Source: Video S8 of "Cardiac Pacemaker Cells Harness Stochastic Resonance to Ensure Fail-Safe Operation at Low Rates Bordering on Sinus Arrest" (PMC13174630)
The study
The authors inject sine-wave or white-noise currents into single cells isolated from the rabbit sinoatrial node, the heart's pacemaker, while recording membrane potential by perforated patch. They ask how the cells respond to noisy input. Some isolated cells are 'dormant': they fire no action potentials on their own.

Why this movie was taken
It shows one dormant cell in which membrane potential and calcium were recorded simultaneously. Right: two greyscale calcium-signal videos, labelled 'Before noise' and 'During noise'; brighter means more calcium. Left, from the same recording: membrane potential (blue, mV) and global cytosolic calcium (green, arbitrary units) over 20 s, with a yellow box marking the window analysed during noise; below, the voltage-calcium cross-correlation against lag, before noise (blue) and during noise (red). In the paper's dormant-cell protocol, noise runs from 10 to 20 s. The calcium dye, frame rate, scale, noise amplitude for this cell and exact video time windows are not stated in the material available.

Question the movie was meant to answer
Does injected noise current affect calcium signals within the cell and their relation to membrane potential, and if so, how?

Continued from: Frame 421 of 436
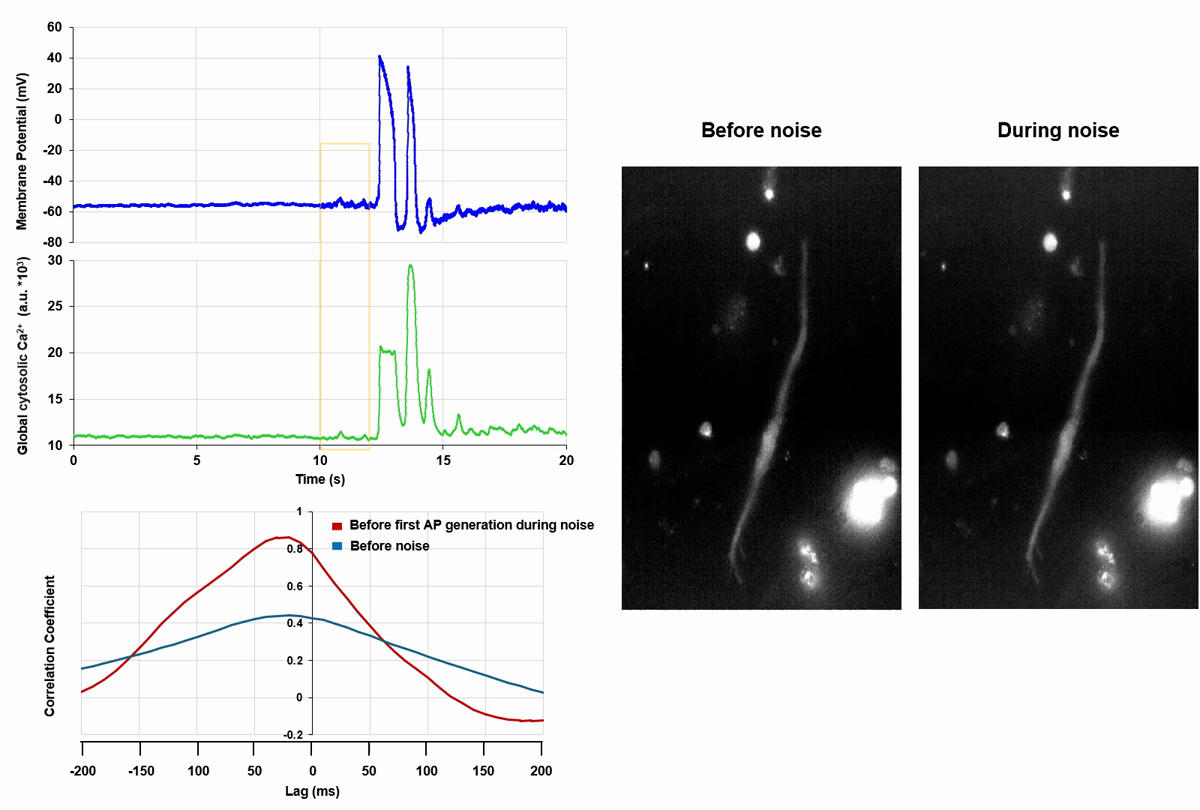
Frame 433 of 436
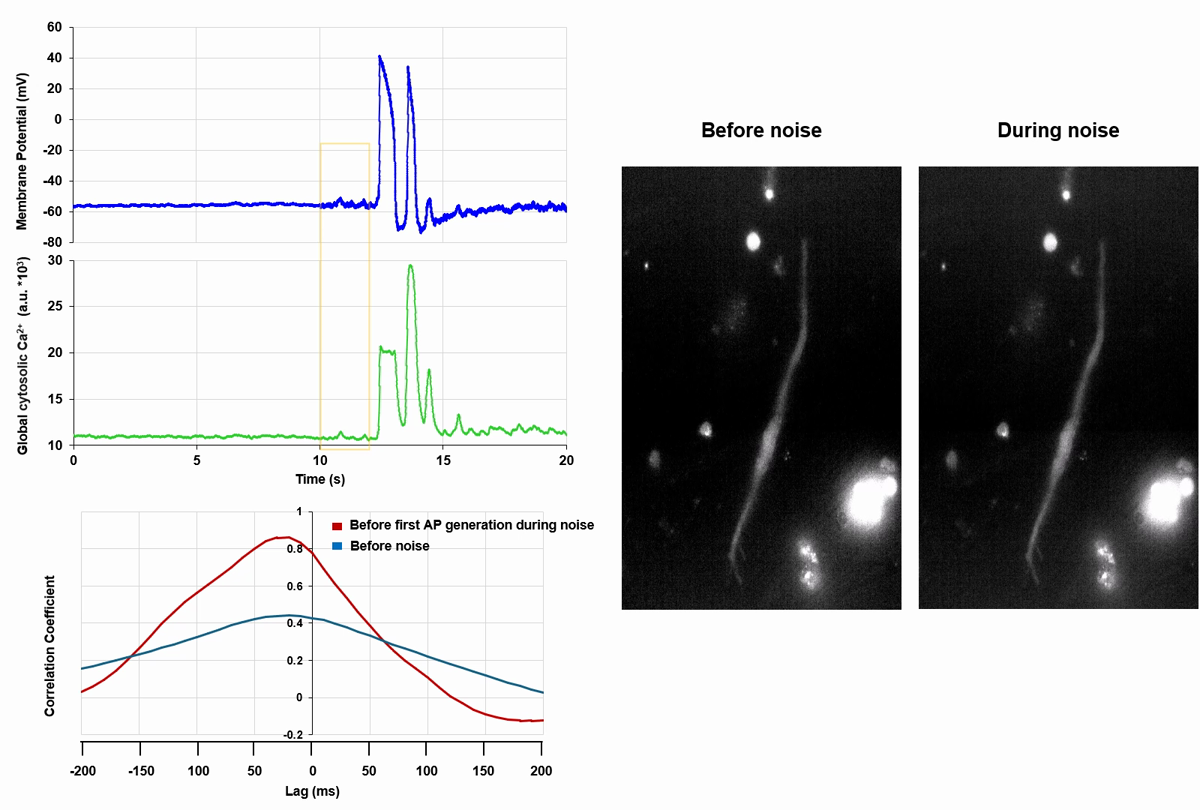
The cell stays below threshold and drifts back toward rest as the recording nears 20 s. At most one faint rise, in the middle and the long process, appears near frames 427-430, and the cell does not shorten. This covers only some 0.3 s, so the quiet adds little evidence that the release sites have shut down.

Across the whole movie, noise probably moved this dormant cell from quiescence to two beats by bringing voltage and calcium changes together. Faint whole-cell calcium rises preceded the first beat, and discrete local releases visibly preceded the second. The higher correlation before firing, about 0.86 against 0.44, fits stronger coupling through calcium channels, ryanodine receptors and sodium-calcium exchange. It could also rise simply because noise enlarges both signals above recording error. Later releases without beats show that calcium release alone was not sufficient. Blocking ryanodine receptors or the exchanger during identical noise would help test their contribution.

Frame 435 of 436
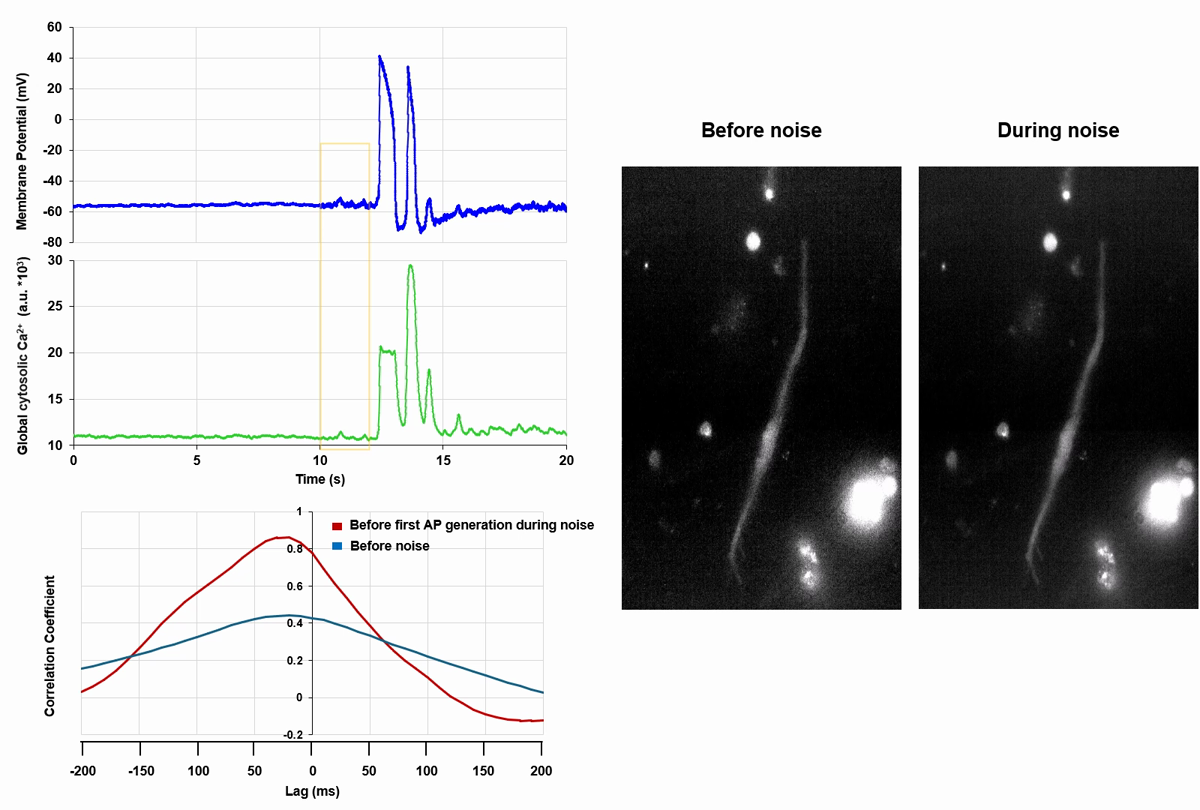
The cell reaches the end of its recording at rest, with no new release, beat or contraction in the noise view. The view before noise has already returned to its opening image, so its small change here is not a response of the cell.

During noise, the cell has regained its resting shape and its calcium is within about 5-15% of the level before noise. This argues against calcium overload or injury as the reason firing stopped, and fits a cell that still clears calcium and relaxes normally but does not reach threshold.

The correlation curves add one point. Before noise the weak correlation decays slowly with lag, as slow shared drifts would produce. Before the first beat it is both higher and narrower relative to its peak, so voltage and calcium were probably fluctuating together on a faster timescale. That fits noise engaging the coupling between them, but does not show which drove the other.

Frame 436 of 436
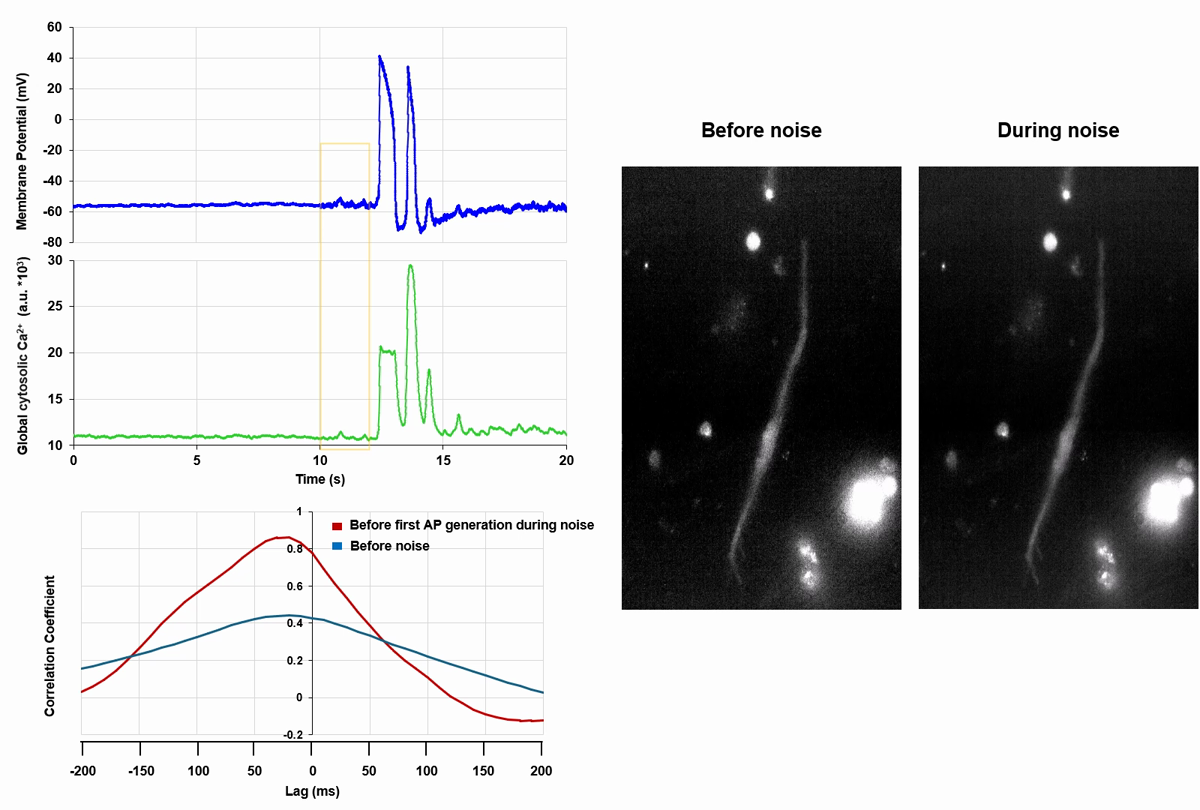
The cell adds no new information in this last image, because the noise view too has returned to its opening picture. The apparent drop in calcium is therefore not a final clearance, and whether another beat would have followed stays unknown.

One caution applies to the coupling measured before the first beat. The boxed window lasts only about 2 s, and its traces contain just a couple of small paired rises in voltage and calcium, near 10.8 and 11.8 s, the same two that appear faintly in the images. Leaving out the first lowers the correlation read from the plotted traces from about 0.9 to 0.6, and leaving out both brings it near its value before noise. These few events therefore largely produce the peak, so it shows that the two signals rose together but is thin evidence for a lasting change in the cell's coupling. They could reflect calcium entry, reticulum release feeding the sodium-calcium exchanger, or both. Repeating the same noise sequence in this cell would help show whether the response is reproducible.

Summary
A nodal cell beats when membrane channels and reticulum calcium release reinforce each other: depolarisation opens calcium channels, and released calcium can drive inward sodium-calcium exchanger current. In this dormant cell, voltage stayed near -56 mV for 10 s without a beat. Matching images to trace, the noise view runs from 10 to 20 s at about 43 frames per second; the last frame or two only return to the opening images.

After noise began, two faint whole-cell calcium rises, about 14% at most near 10.8 s (frame 38) and 4-8% near 11.8 s (frame 80), accompanied small depolarisations. Near 12.4 s (frame 106) an action potential raised calcium along the whole cell almost at once. Near 13.5 s (frames 147-156) separate local releases in the swollen middle and both processes preceded a second, larger whole-cell transient, and the cell shortened by about 8%. Near 14.4 s (frames 185-195) a third release filled the middle and part of the long process, without a beat. Weaker releases followed near 15.1 and 15.6 s, then small focal and whole-cell rises continued until about 19.4 s (frame 407). The cell regained its resting length and stayed below threshold.

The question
The movie answers partly. Noise was followed by calcium activity absent beforehand: faint whole-cell rises before any beat (frames 38 and 80), whole-cell transients (frames 106 and 156) and local releases with subthreshold voltage bumps (frames 190 and 247), while the view before noise stayed quiet. Before the first beat, peak voltage-calcium correlation was about 0.86, against 0.44 before noise, so the signals became more closely related.

The movie does not show how. No discrete local release was resolved before the first beat, and the two small paired rises account for most of the higher correlation. Before the second beat, release began while the membrane was still near -70 mV, which favours the reticulum as its source. Noise could act through calcium channels, with release and exchanger current feeding back, but one cell and one noise run cannot establish direction or reproducibility.

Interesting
1. The second transient and the releases near 14.3, 15.1 and 15.4 s all began on the side of the swollen middle facing the forked end; later ones also began on the opposite side. This could mark a ryanodine receptor cluster that is unusually sensitive or well loaded. The recurrence is fairly certain, the cause a guess. Faster imaging with repeated noise, then ryanodine receptor staining of the same cell, would test it.

2. The cell shortened visibly with the second transient but not the first, although the second action potential was briefer. Reticulum loading during the first beat could have enlarged the second release past a contractile threshold. The shortening is clear, the explanation moderately likely. Caffeine pulses before and after one evoked beat would measure the load.

3. After each beat, voltage fell to about -72 mV, well below rest, and after the second it took several seconds to recover. Lingering potassium current could suppress firing, yet hyperpolarisation could also activate HCN channels and restore calcium channels. The undershoot is clear, its role uncertain. E-4031 and ivabradine, applied separately during identical noise, would help separate these.

